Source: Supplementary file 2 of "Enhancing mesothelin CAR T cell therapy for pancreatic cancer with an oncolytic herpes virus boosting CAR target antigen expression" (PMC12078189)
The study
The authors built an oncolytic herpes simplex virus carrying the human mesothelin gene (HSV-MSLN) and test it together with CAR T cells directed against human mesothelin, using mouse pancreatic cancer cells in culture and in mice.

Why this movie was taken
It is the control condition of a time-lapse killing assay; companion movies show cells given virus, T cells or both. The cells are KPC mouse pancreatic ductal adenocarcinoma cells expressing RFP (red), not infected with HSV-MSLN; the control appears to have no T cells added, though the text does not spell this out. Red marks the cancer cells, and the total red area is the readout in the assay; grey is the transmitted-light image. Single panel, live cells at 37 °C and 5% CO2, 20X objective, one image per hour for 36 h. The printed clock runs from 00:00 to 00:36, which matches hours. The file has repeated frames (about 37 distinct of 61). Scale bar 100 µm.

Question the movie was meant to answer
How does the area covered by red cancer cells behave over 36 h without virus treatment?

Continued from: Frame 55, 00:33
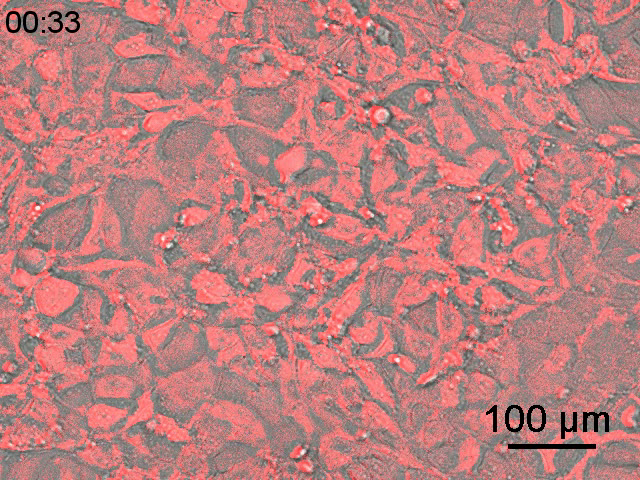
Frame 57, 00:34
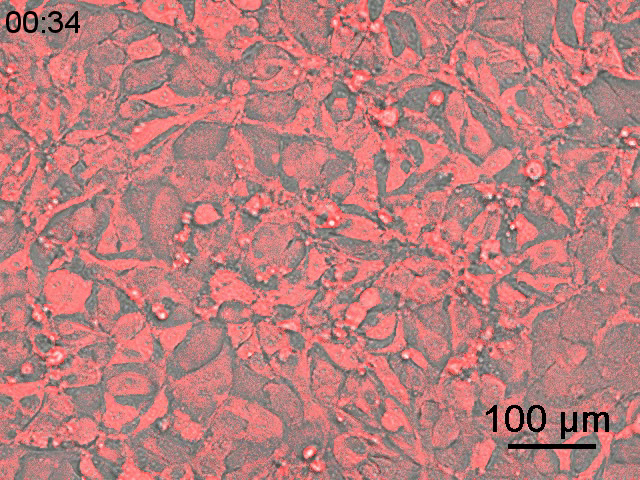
The KPC cells mainly re-spread, with one possible division and RFP coverage still broadly steady. Near the centre, the cell that was a sphere at 32 h and tapering at 33 h is now broad and thin with only a speckled signal. This completes its recovery of adhesion and supports the idea that cell thickness, as well as expression, shapes the RFP signal. In the upper left, a compact oval gives way to a long RFP-high spindle, probably through the same renewed adhesion.

Just below the centre, an elongated RFP-high cell is replaced by two smooth, touching lobes along its old axis. Rapid mitosis fits, but no single rounded stage was caught, so contraction or early apoptotic blebbing remains possible.

The vesicle-containing cell stays intact with a more scalloped, less rounded edge, so its contraction was not fatal. Left of centre, refractile bodies loosen into small pieces beside a still-smooth cell, as expected of debris. Right of centre, a round, refractile body may be a dying cell.

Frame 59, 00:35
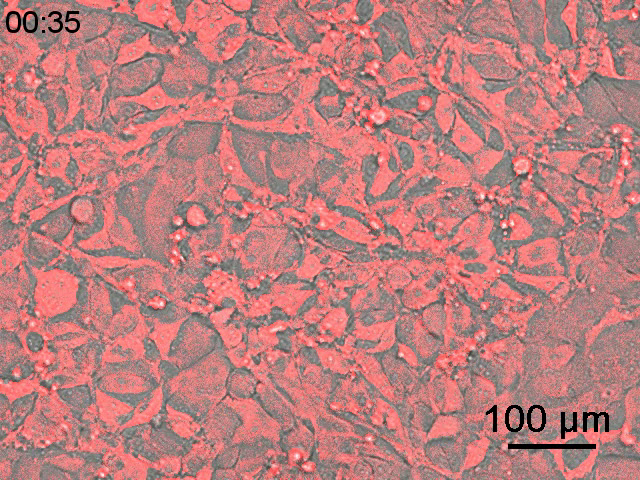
The KPC sheet carries its turnover through to this late hour: one cell rounds up, another shrinks and may be dying, others re-spread, and RFP coverage is steady over the hour. Just below the centre, the two touching lobes give way to a flatter, irregular RFP-high area. Daughters regaining adhesion would do this, but I cannot resolve two cells, so division stays unproven.

Near the left edge, a smooth sphere stands where a speckled cell lay flat an hour ago. Mitotic entry or loss of adhesion could explain such fast rounding. Left of centre below, an RFP-high cell whose edge has been scalloped for hours turns lumpier but stays in one piece, so surface blebbing or debris on top fits better than completed apoptosis. The smooth cell beside the debris above it shrinks and may be dying.

Right of the upper centre, a compact oval broadens into a wedge between its neighbours, consistent with renewed adhesion. The vesicle-containing cell remains intact, and the refractile body right of centre persists without fragmenting, so its fate is unsettled.

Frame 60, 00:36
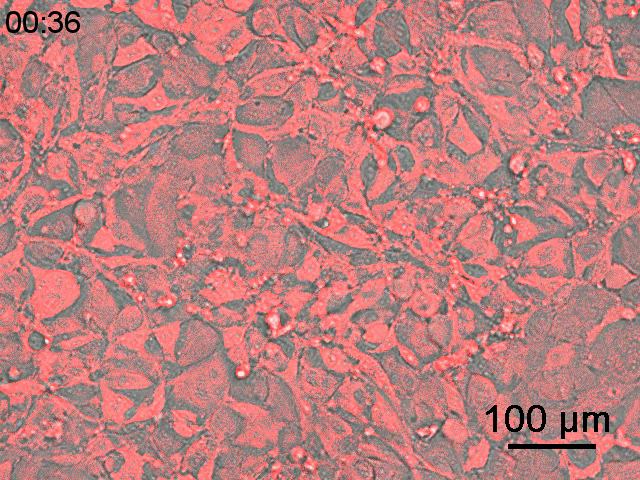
The KPC sheet ends the 36 h crowded and nearly confluent, with no cleared area and more strong RFP than it began with: about 51% of the field, against 31% at the start, although faint RFP already covered most of it then. Left of centre, the shrunken, smooth body beside the debris is gone, and the cells around its site remain spread, so it probably detached. The lumpy cell below keeps its scalloped edge and does not fragment, so death there is unproven. The sphere near the left edge persists without a visible split, and the vesicle-containing cell is intact. Above the centre, the refractile cell that rounded by 25 h is still a sphere, neither divided nor broken up. Right of the lower centre, a spread RFP-high cell draws into a rounded one, while refractile fragments stand out left of it, from local death or relocated debris.

Over the movie, sporadic death without virus never outpaced renewal, re-spreading and RFP accumulation. Because the sheet started nearly full, much of the rise probably reflects brighter or thicker cells as well as new ones. Refractile debris, about 3% of the field by now, is too small to explain it.

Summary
KPC cells, without HSV-MSLN, maintain a crowded sheet in which rounding, re-spreading, death and probably some division run side by side, while strong RFP slowly spreads across it. At 0 h the sheet is already nearly confluent, with strong RFP in compact cells and faint, speckled RFP in thin ones. The two-lobed cell at 4 h is the best candidate division; most later spheres flatten without a visible sister, so reversible loss of adhesion and cortical contraction probably explain many of them. Scattered cells become lobed, refractile clusters, probably by apoptosis, notably at 10, 12, 17 and 29–30 h, when two long-rounded central cells die in turn. Refractile bodies grow from about 1% of the field at 9 h, when focus first shows them, to 3% at 36 h, so debris accumulates, but a rising death rate is unproven. Neighbours re-spread throughout, and at 36 h the sheet is still crowded, with no cleared area.

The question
The area covered by RFP-expressing cells does not fall over 36 h; it rises. The share of the field with strong RFP changes little at first (31% at 0 h, 33% at 12 h, 36% at 18 h), climbs to about 47% by 26 h and ends near 51%, roughly 1.6-fold overall. At a permissive cutoff it rises only from 81% to 87%, because faint RFP already covers most of the sheet. The size of the gain therefore depends on the cutoff. The same measure falls from 59% to 23% at the permissive cutoff in the companion movie where the sheet breaks up, so it can detect loss. Growth, thicker crowded cells and accumulating RFP could each produce the rise, and nothing here separates them; a broad dim cell at the right edge hardly brightens, so the change is not simply uniform. Debris covers too little of the field to explain it, and RFP-low cells are undercounted. Rising coverage shows no net collapse, not an absence of death, and cannot by itself show what virus or T cells add.

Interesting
First, rounding has different outcomes. Most spheres re-spread; the central pair stays round for hours and dies by 30 h; and a refractile cell above the centre, round by 25 h, is still a sphere at 36 h apart from a brief elongation at 28 h. Mitotic arrest, failed adhesion or a dead cell that stays attached could explain these; I am confident of the prolonged rounding, not its cause. Imaging a chromatin and cell-cycle reporter every few minutes, with a caspase-3/7 dye, would separate them.

Second, RFP-low areas sit inside rings of strong RFP. Some seen at 21 h vanish or open within an hour or two, but one right of centre lasts from 14 to 22 h, and another in the upper right shows a nucleus at 2–4 h and persists for many hours. The long-lived ones are probably RFP-low cells encircled by neighbours, the brief ones vacuoles or gaps; my confidence in true cell-in-cell engulfment is low. Confocal stacks with membrane and nuclear dyes would tell.

Third, RFP-low cells persist, including a broad one at the right edge from 14 to 36 h. They could be low expressers, silenced cells or simply thin cells; I am fairly sure that the readout undercounts them. Sorting cells by RFP, regrowing them and counting all nuclei would test stability and the size of the bias.

